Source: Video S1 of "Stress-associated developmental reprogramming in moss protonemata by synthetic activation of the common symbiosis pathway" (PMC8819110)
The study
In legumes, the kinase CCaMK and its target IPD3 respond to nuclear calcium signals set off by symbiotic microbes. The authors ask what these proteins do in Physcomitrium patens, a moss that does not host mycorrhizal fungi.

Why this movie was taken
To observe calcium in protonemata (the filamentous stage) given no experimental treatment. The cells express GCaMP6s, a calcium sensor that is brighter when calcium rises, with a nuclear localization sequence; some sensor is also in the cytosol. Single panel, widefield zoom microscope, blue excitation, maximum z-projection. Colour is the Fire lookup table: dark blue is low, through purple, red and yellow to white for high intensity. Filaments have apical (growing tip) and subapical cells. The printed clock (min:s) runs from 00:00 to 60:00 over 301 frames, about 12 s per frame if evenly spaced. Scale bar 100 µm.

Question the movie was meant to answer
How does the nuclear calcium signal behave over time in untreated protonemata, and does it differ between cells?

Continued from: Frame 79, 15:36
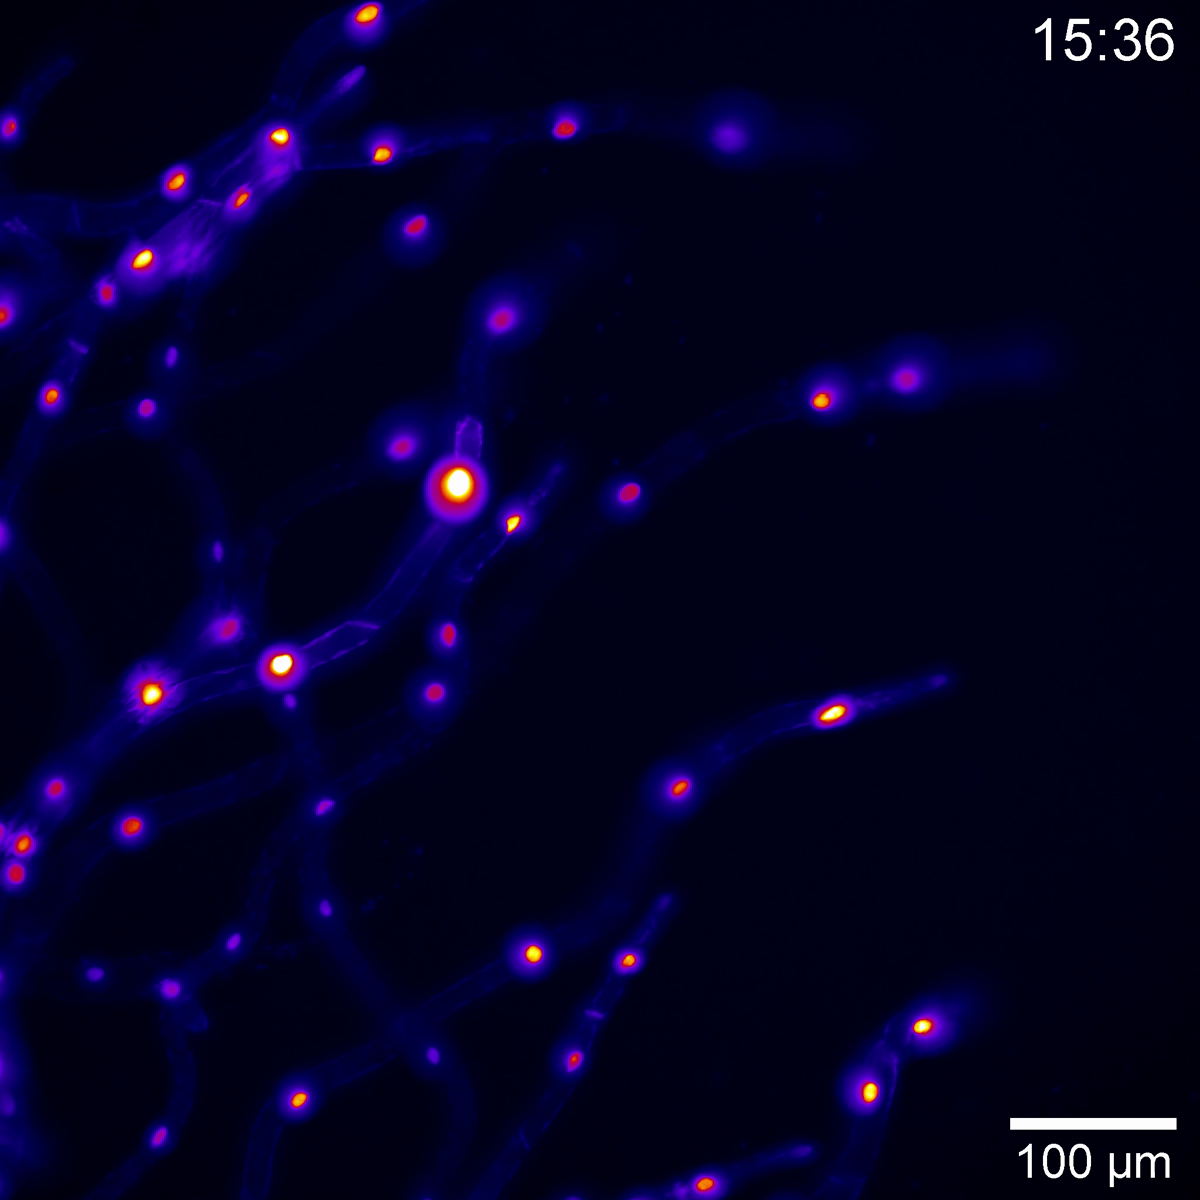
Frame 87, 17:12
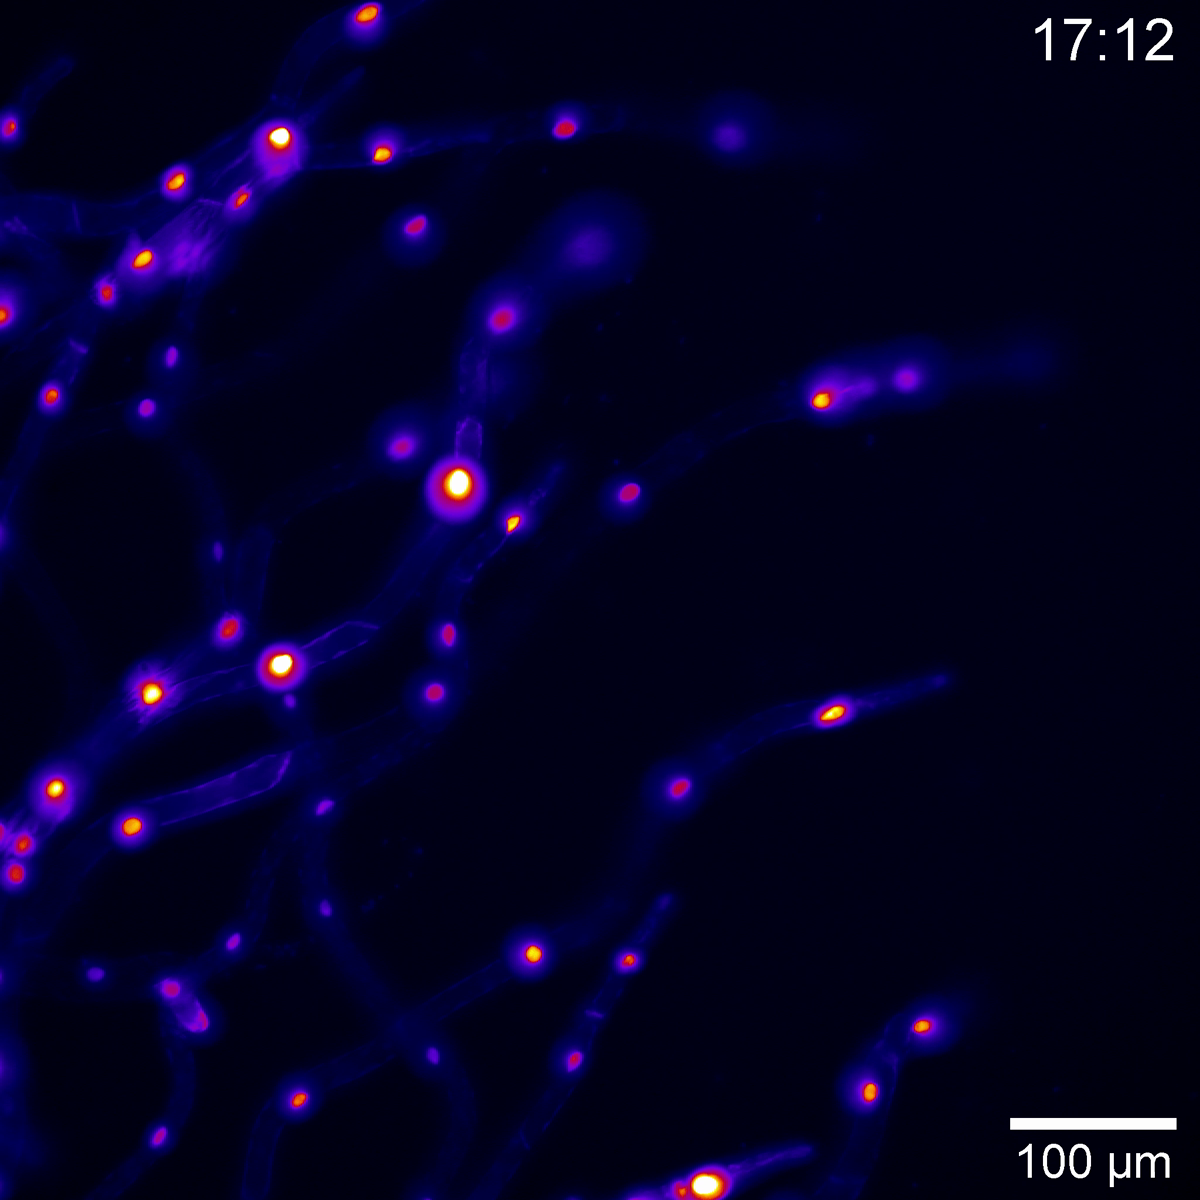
The backward relay has reached a fourth cell in the filament above the short mid-colony one, but more slowly. Its third nucleus saturates by about 16:12 and is dimming again by 17:00, while the fourth rises between about 16:24 and 17:12, some one and a half minutes behind the third. The first two stay high, so recovery does not follow the order of activation. The same filament's tip cytosol brightens again by 17:12, about four minutes after its previous rise, so a repeating source near the tip is plausible.

The second long filament from the top can be traced back through its fourth and fifth cells into this region, and the fifth cell gives the clearest view of one cell activating. Its cytosol brightens at the front cross-wall by 16:12, then along the cell, and its nucleus rises more modestly over the next minute. The fourth cell, ahead of it, shows no matching nuclear rise, so the trigger probably arose locally or passed without one.

At the lower margin, one filament's tip cytosol flashes near 16:00 and its nucleus climbs to saturation by 17:00. Calcium also rises by 17:12 in a short side outgrowth, probably a young branch, while its nearest nucleus brightens only slightly.

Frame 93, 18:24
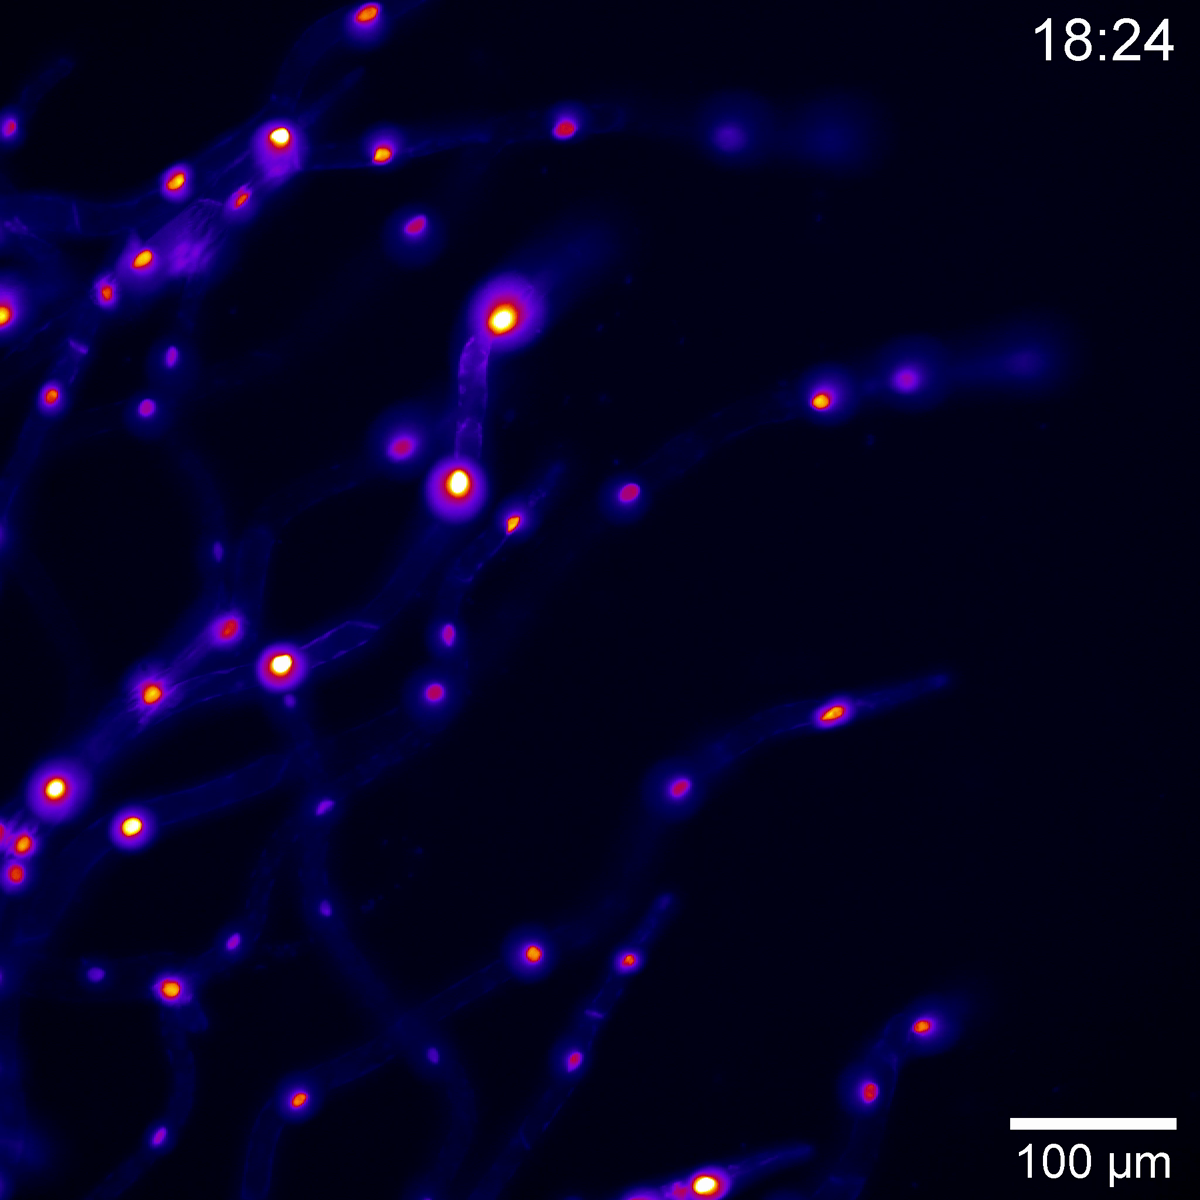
Cytosolic calcium rises are now giving way to nuclear ones in several separate cells, which strengthens that order as a common pattern. In the relay filament, the tip cytosol brightens back toward the nearest nucleus by about 17:24, then fades as that nucleus climbs to near saturation between 17:48 and 18:24. This nucleus had stayed modest while cells behind it fired, so a cell can pass on or bypass a signal without a large nuclear rise and still respond to a later one. What made it responsive this time is unclear; recovery from a refractory state is one possibility.

The side outgrowth behaves alike: its cytosol fades by 18:00 as the adjacent nucleus brightens, so its earlier weak response was just the onset. The second long filament's fifth nucleus also nears saturation after its cytosol fades.

Durations still differ. In the second long filament's subapical cell, the nucleus peaks around 17:36 and is dimming by 18:12, its third spike in about five minutes, while the relay's first two nuclei stay high. Here the cytosol ahead of the subapical nucleus brightens from 17:00, and the tip follows only near 17:48. The subapical cell can therefore fire before the tip and needs no tip signal to start.

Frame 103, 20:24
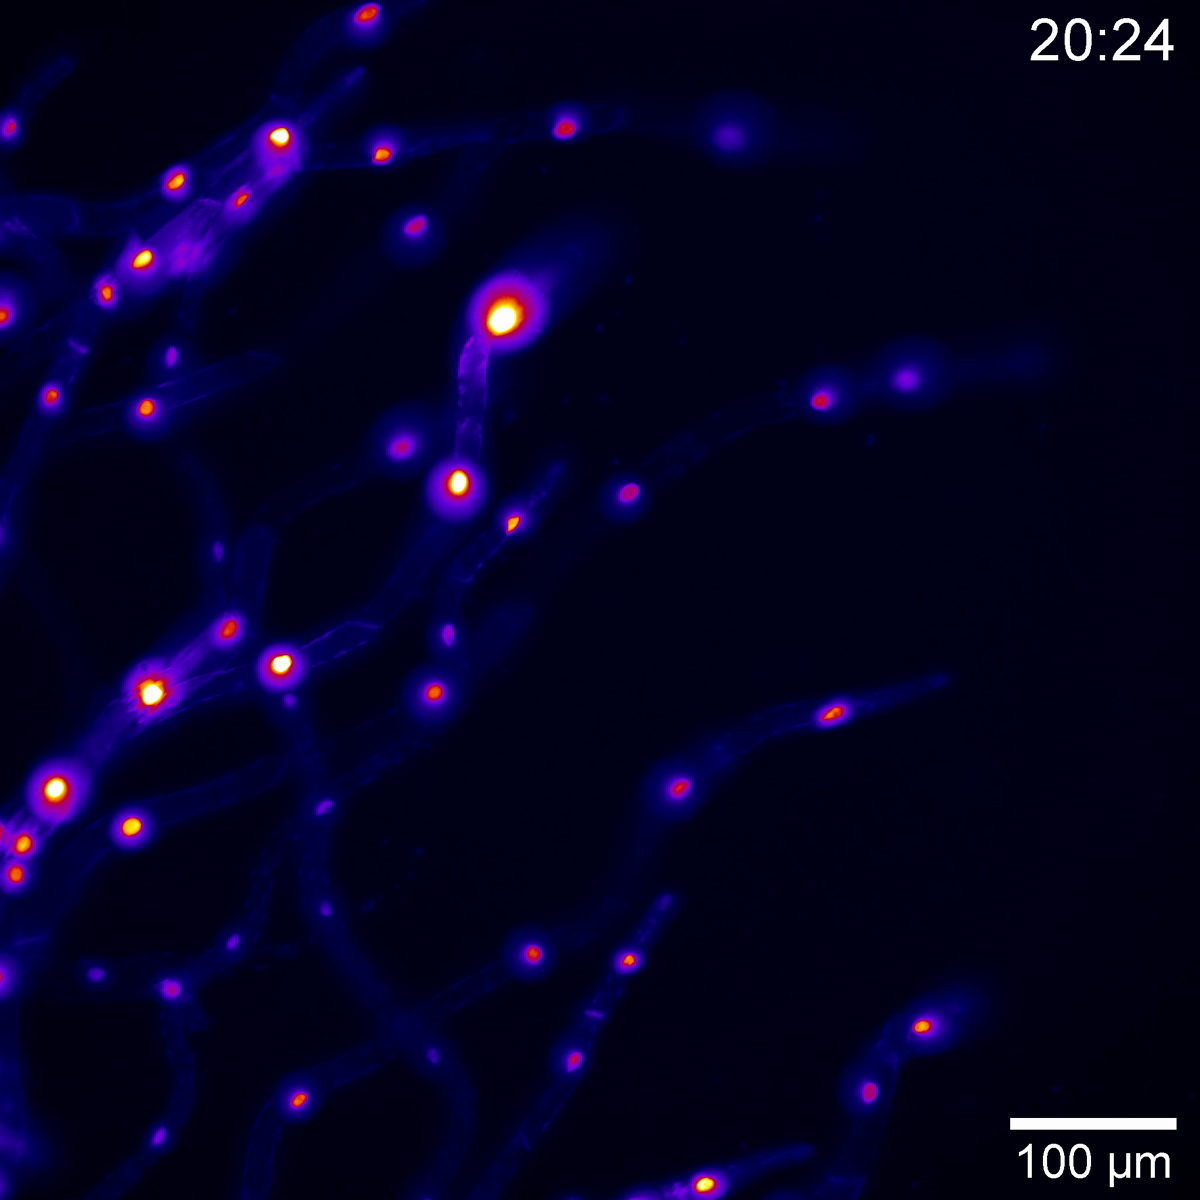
Recovery and fresh activation now run side by side, so untreated cells evidently cycle on independent timers. In the second long filament from the top, the tip cytosol fades by 18:48 and the subapical nucleus, which had risen first, declines to its resting level by 20:24. A lower branch-point nucleus, beside the side outgrowth, also dims within about a minute. In the uppermost filament, the tip cytosol brightens at 18:48 and is nearly gone by 19:48, again without a response from the nearest nucleus.

In the older part, a nucleus, probably the relay's third, climbs again and saturates as nearby cytosol brightens, while the relay's front nuclei stay high. In the second long filament, the fourth nucleus, ahead of the earlier-responding fifth, takes a first modest step up near 19:24 as cytosol brightens at its front end. That end borders the third cell, so the step probably reflects a local source rather than calcium simply crossing from the cell behind, although forward spread remains possible. The uppermost filament's fourth nucleus also begins a new spike just before 20:24, with cytosol lighting the apical part of its cell.

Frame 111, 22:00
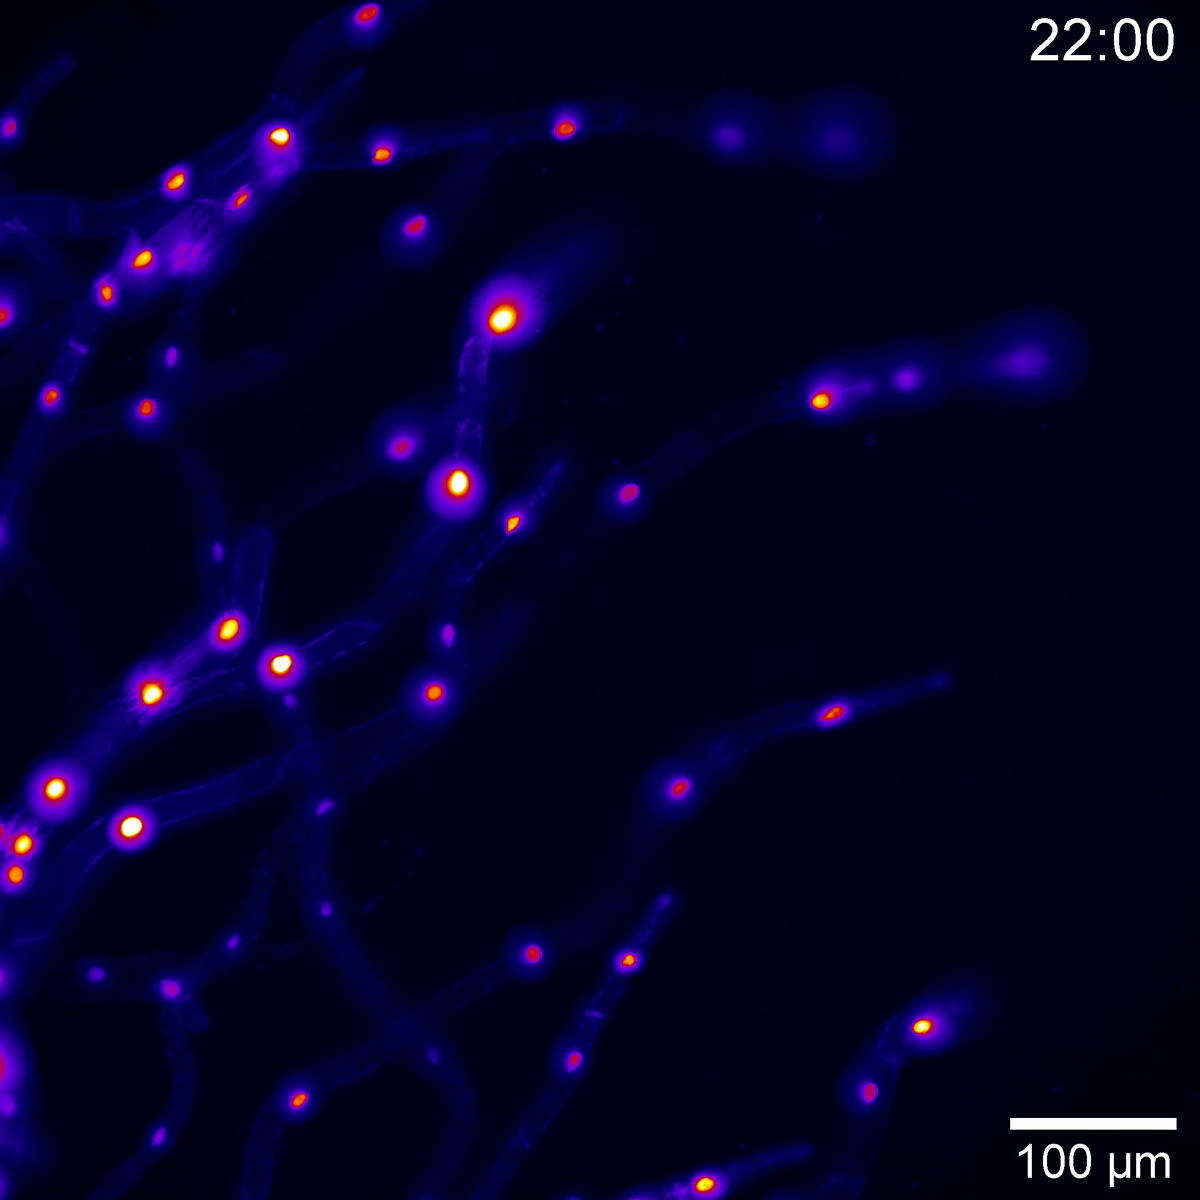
Cells that had recovered are firing again. In the second long filament from the top, the subapical cell again leads: its cytosol is bright ahead of its nucleus at 21:48, and the nucleus climbs by 22:00 while the tip cytosol is still strengthening. This second case supports a calcium source in the subapical cell itself. The apical nucleus between these signals barely changes, so it appears poorly coupled to cytosolic calcium.

The uppermost filament's tip also re-fires, nearly three and a half minutes after its previous rise. In a blurred filament passing behind the relay filament, cytosolic calcium appears near the tip at 21:00, extends backward toward the nucleus by 21:24 and clears by 21:48, again without a clear nuclear response.

The cell behind it in that blurred filament acts differently. Its nucleus, next to the relay's recently saturated third one, rises strongly by 22:00, about three minutes after that neighbour, consistent with slow spread from the older part into this branch. The uppermost filament's fourth nucleus spikes at 20:48 and has recovered by 21:48, whereas the second long filament's fifth nucleus climbs back to saturation. The relay's front nuclei remain high.

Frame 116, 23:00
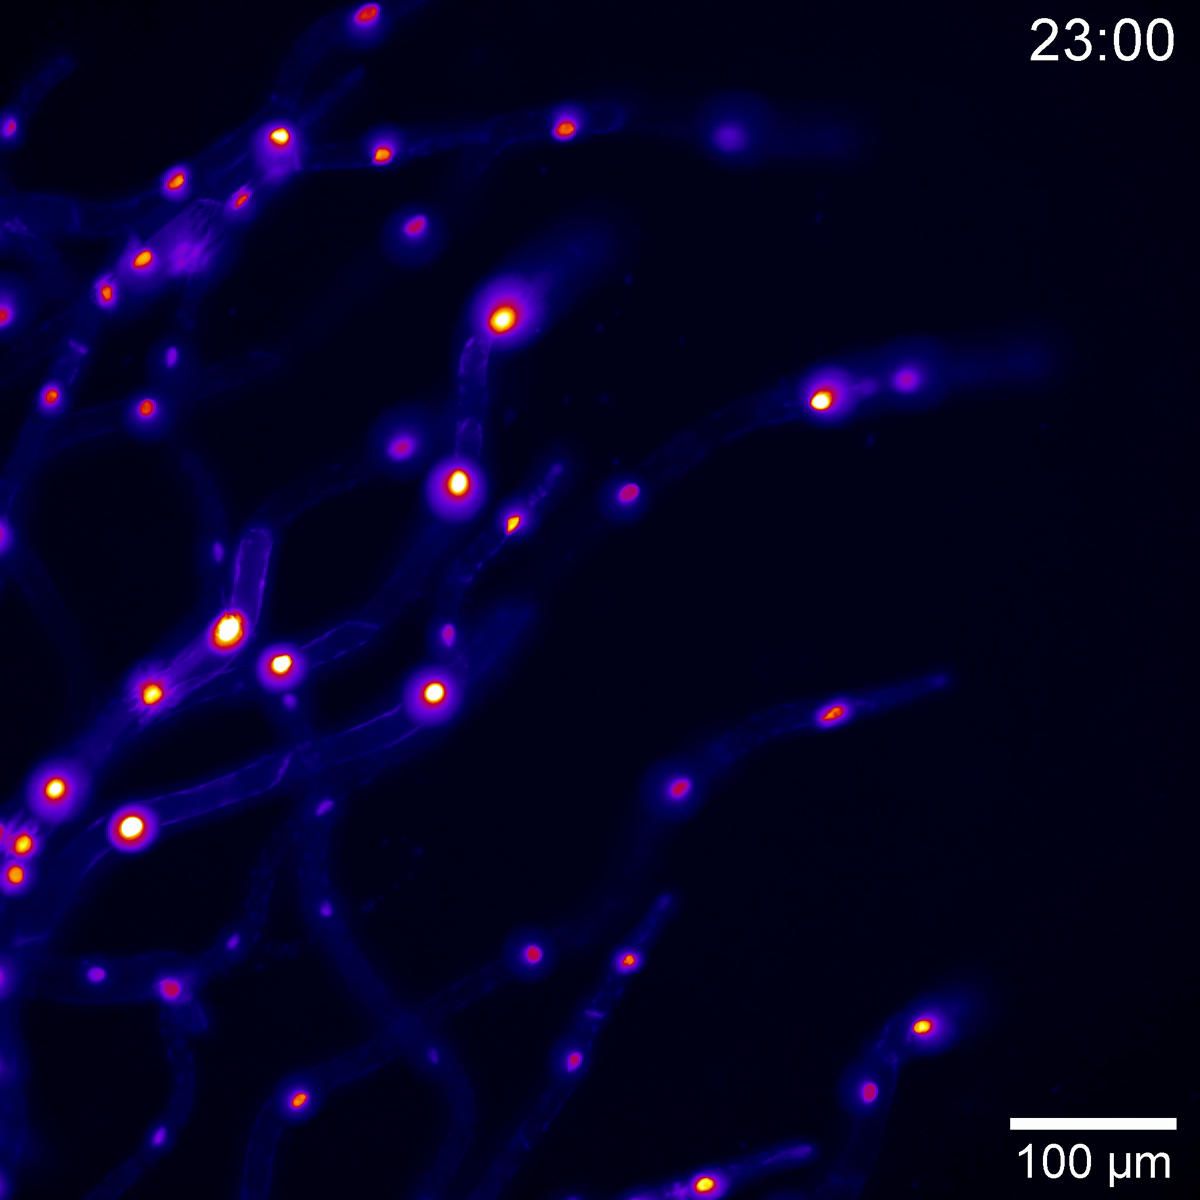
Calcium in two filament tips is released and then cleared from the cytosol within about a minute, whereas subapical nuclei hold theirs longer. In the second long filament from the top, the tip signal extends back toward the apical nucleus by 22:24 and is nearly gone by 23:00. The uppermost tip fires and clears at almost the same time. Both apical nuclei change little, so even a signal travelling toward them produces at most a weak response. The subapical nucleus behind the second tip nears saturation by 22:24, while that tip is still bright, and stays high. This supports a separate local source in that cell.

Further back in the same filament, activation now moves forward: the fourth nucleus climbs steeply from about 22:24 to near saturation at 23:00, after the fifth had already saturated. Cytosol at the front of the fifth cell brightens with it, while cytosol ahead of the fourth nucleus lags slightly. The blurred filament's subapical nucleus rose about a minute before its apical cytosol. Cytosol-first order is therefore not universal; in these cells calcium is probably released at the nucleus first and then appears in the surrounding cytosol. In Arabidopsis root cells, nuclear release likewise precedes the cytosolic rise (PMC6814746).

